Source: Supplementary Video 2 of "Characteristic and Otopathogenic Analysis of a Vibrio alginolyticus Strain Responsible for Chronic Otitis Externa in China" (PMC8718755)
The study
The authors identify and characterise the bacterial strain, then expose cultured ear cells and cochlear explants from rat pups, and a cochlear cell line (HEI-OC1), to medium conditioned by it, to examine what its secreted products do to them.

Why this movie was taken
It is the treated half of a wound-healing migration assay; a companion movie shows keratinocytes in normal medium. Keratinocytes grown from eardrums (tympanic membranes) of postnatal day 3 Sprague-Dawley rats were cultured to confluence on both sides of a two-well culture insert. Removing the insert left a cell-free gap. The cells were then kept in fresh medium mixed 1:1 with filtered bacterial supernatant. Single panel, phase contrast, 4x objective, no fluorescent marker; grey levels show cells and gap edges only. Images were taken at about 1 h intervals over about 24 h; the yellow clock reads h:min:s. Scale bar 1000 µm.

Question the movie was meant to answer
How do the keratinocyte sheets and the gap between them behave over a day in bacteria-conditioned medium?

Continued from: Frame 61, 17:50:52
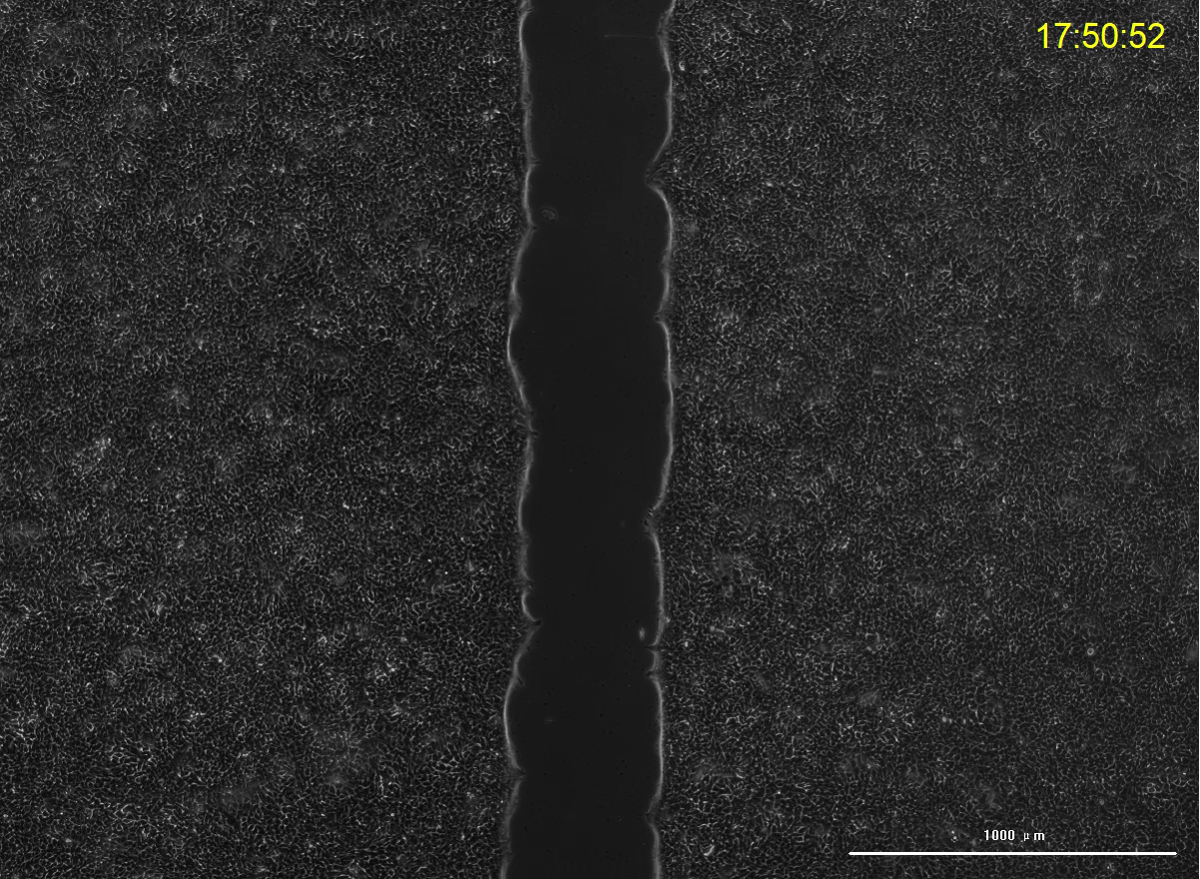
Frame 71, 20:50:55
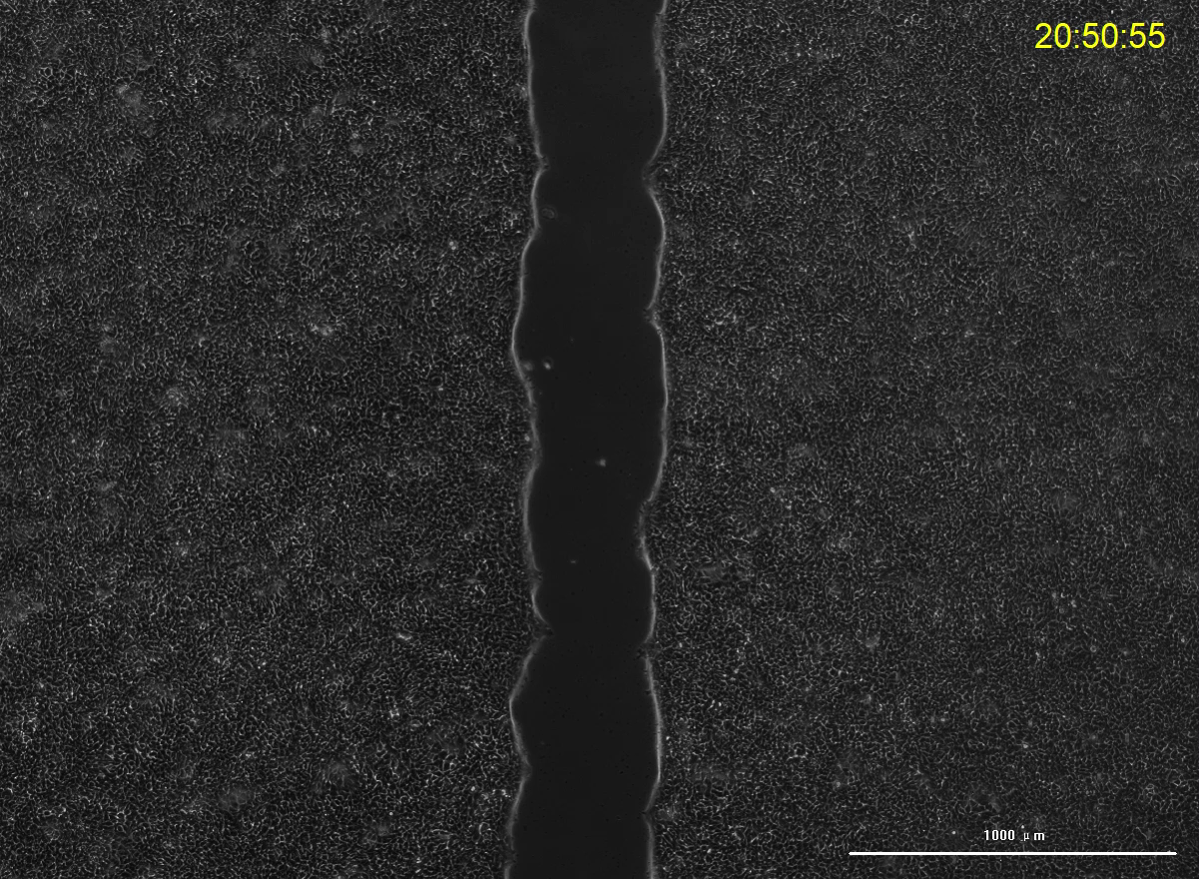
The keratinocytes keep advancing into the gap, slowly but now along almost the whole of both borders, so the closure that began before eighteen hours is sustained. Over three hours each border gains about 20 µm on average, arcs as well as points, with local gains from about 10 to 35 µm; even the two left bays that hung back are moving. The gap is now about 350–440 µm wide along most of its length, averaging 400 µm, and roughly 320–340 µm between the closest points. At this pace, full closure would need well over another day.

A few short bays on the lower borders merge into longer arcs as their margins move outward, but the borders as a whole stay scalloped. Border cells there are probably crawling, and tension along the margin may also help, because along an inward-curving bay it pulls toward the gap. Rows just behind the borders again creep a few micrometres forward, so they are being stretched after the edge and probably resist it passively, rather than contracting away from it.

A cluster about 600 µm behind the left border barely moves, still favouring spreading near the edge over whole-sheet sliding. Both sheets remain continuous: slow motility with cohesion, not overt killing.

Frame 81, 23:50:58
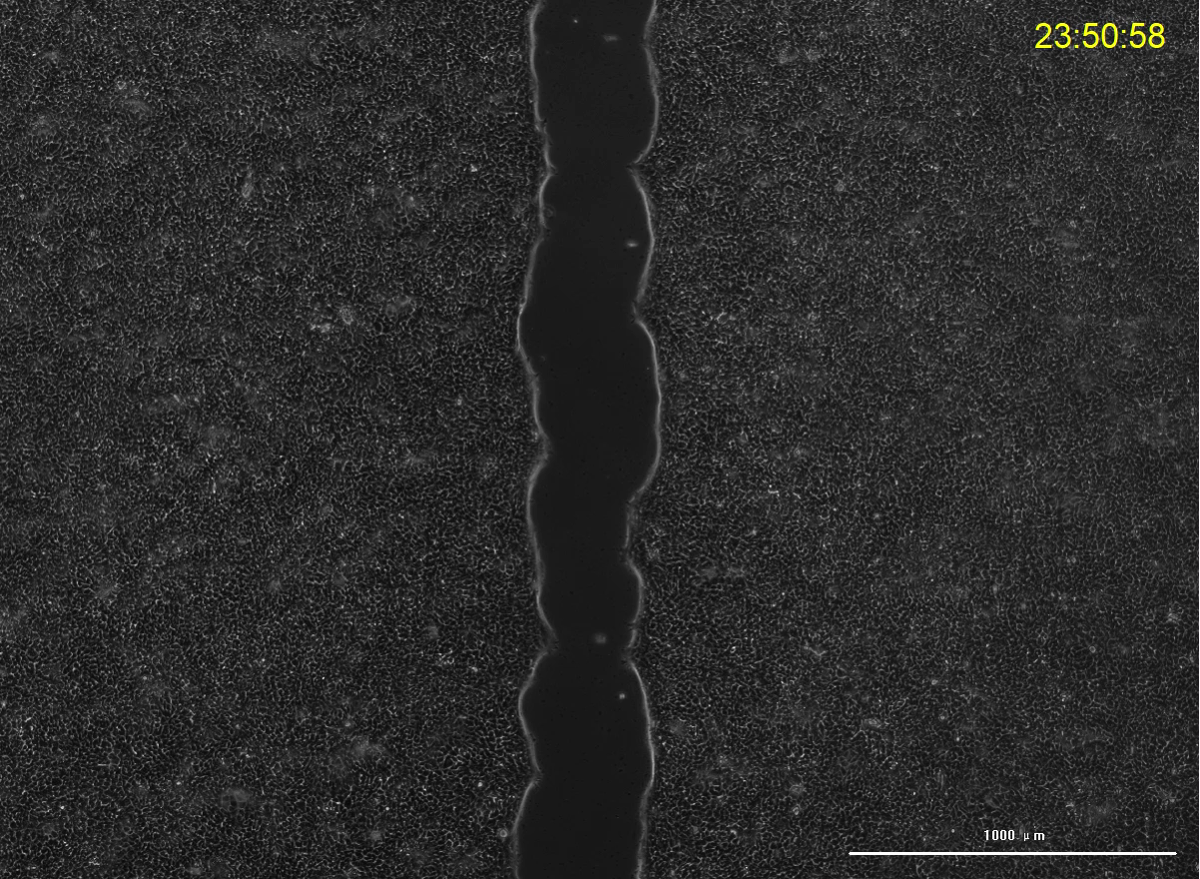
The keratinocytes end the day still closing the gap, a little faster than before and unevenly. Left border cells gain about 15–35 µm in three hours. On the right, arcs gain about 20–35 µm and several points about 40–50 µm, so the gap narrows at roughly 18 µm/h. It is now about 270–390 µm wide along most of its length, averaging 345 µm, and roughly 225–250 µm between the closest points. One lower right bay has become sharply curved again as its neighbours advance. Cells at these points may be acting as leaders, with stronger traction than the arcs, though lamellipodia cannot be resolved.

Clusters behind the left border hardly move, and both sheets remain continuous. About two-thirds of the original gap width remains after a long near-stall, whereas the untreated companion, which began with a somewhat narrower gap, is almost sealed. Motility thus looks impaired more than survival. The final pace approaches the roughly 22 µm/h at which the untreated gap was closing a few hours earlier, so much of the difference is a delayed start. Slowly lost inhibition or slow activation could explain that; without a sterile-broth control, bacterial products remain the probable but unproven cause.

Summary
Eardrum keratinocytes close gaps by crawling at a free edge while junctions hold the sheet together, as known from other keratinocyte cultures. Here, two confluent sheets began with nearly straight borders about 500 µm apart. During the first six hours the mean gap hardly changed, but from about two to three hours cells at a few points, some drawn out into tapered tufts, crept out by roughly 25–30 µm. The margins between them neither advanced nor retreated, which scalloped the borders.

The points kept creeping, but most of the margin was almost stalled at twelve hours, when about 5% of the gap had closed. Between about fifteen and eighteen hours most arcs began advancing too, and both borders then moved at roughly 10 µm/h or less, with some right-hand points faster near the end. By 23:50 the gap was mostly 270–390 µm wide and roughly 225–250 µm at its narrowest. Rows within about 400 µm of the borders crept forward roughly 25–30 µm over the day, and deeper cells much less, so edge cells probably crawled and spread while junctions drew followers after them. Both sheets stayed continuous, without widespread rounding or detachment.

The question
In bacteria-conditioned medium, the keratinocyte sheets stay cohesive, nearly stall for half a day, then close the gap slowly and unevenly, leaving about two-thirds of its width open. The movie clearly answers how the sheets behave: 0:00 and 6:02 show a nearly unchanged mean gap, 11:55 shows only local points ahead, and 17:50 and 23:50 show sustained but incomplete closure. The untreated companion narrows from the first hours, loses about a third of its gap by nine hours and is almost sealed by 23:50. Its gap started somewhat narrower, but it also closed more than twice the distance, so slow closure is not normal for these cells in normal medium. That fits inhibition by the conditioned medium, though each condition is one field and diluted nutrients or spent broth could contribute. Bacterial media can act this way: in human eardrum keratinocytes, medium from Staphylococcus aureus biofilms cut migration to about 13% of a broth control, while Pseudomonas media did not (PMC5388174). A 1:1 mix with sterile bacterial broth is the missing control. Phase contrast alone cannot exclude sublethal injury.

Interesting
First, border cells advance at points separated by arcs many cells long, and upper right points persist from about three hours onward. In other epithelia a contractile cable speeds inward-curving edges (PMC4510701), yet here the bays lag, so crawling leaders probably do most of the work and resisting followers hold the arcs back. Uneven margins left by the insert could also choose the sites. I am confident of the pattern but not its cause. Imaging actin, phosphomyosin and paxillin at higher magnification, with mild myosin inhibition, would test it.

Second, advance picks up after about fifteen hours. The untreated sheets quicken then too, so part of this may be normal activation. By the end the treated gap closes at about 18 µm/h, near the 22 µm/h seen earlier in the companion, so the treatment may mainly delay the start. I am fairly sure of the delay, but not of any recovery. Refreshing the conditioned medium at twelve hours, or washing it out, alongside heat-treated and broth controls, could separate lost inhibition from slow activation.

Third, small rings and a bright-outlined patch appear within the sheets and vanish, the patch after about eight hours, leaving continuous cells. A similar ring persists for hours in the untreated sheet, so rings are not a specific sign of damage. They could be fluid-filled domes, loose surface cells or small openings that close. My confidence in any one is low. Confocal side views with a membrane dye, plus ion-transport inhibitors, would distinguish them.

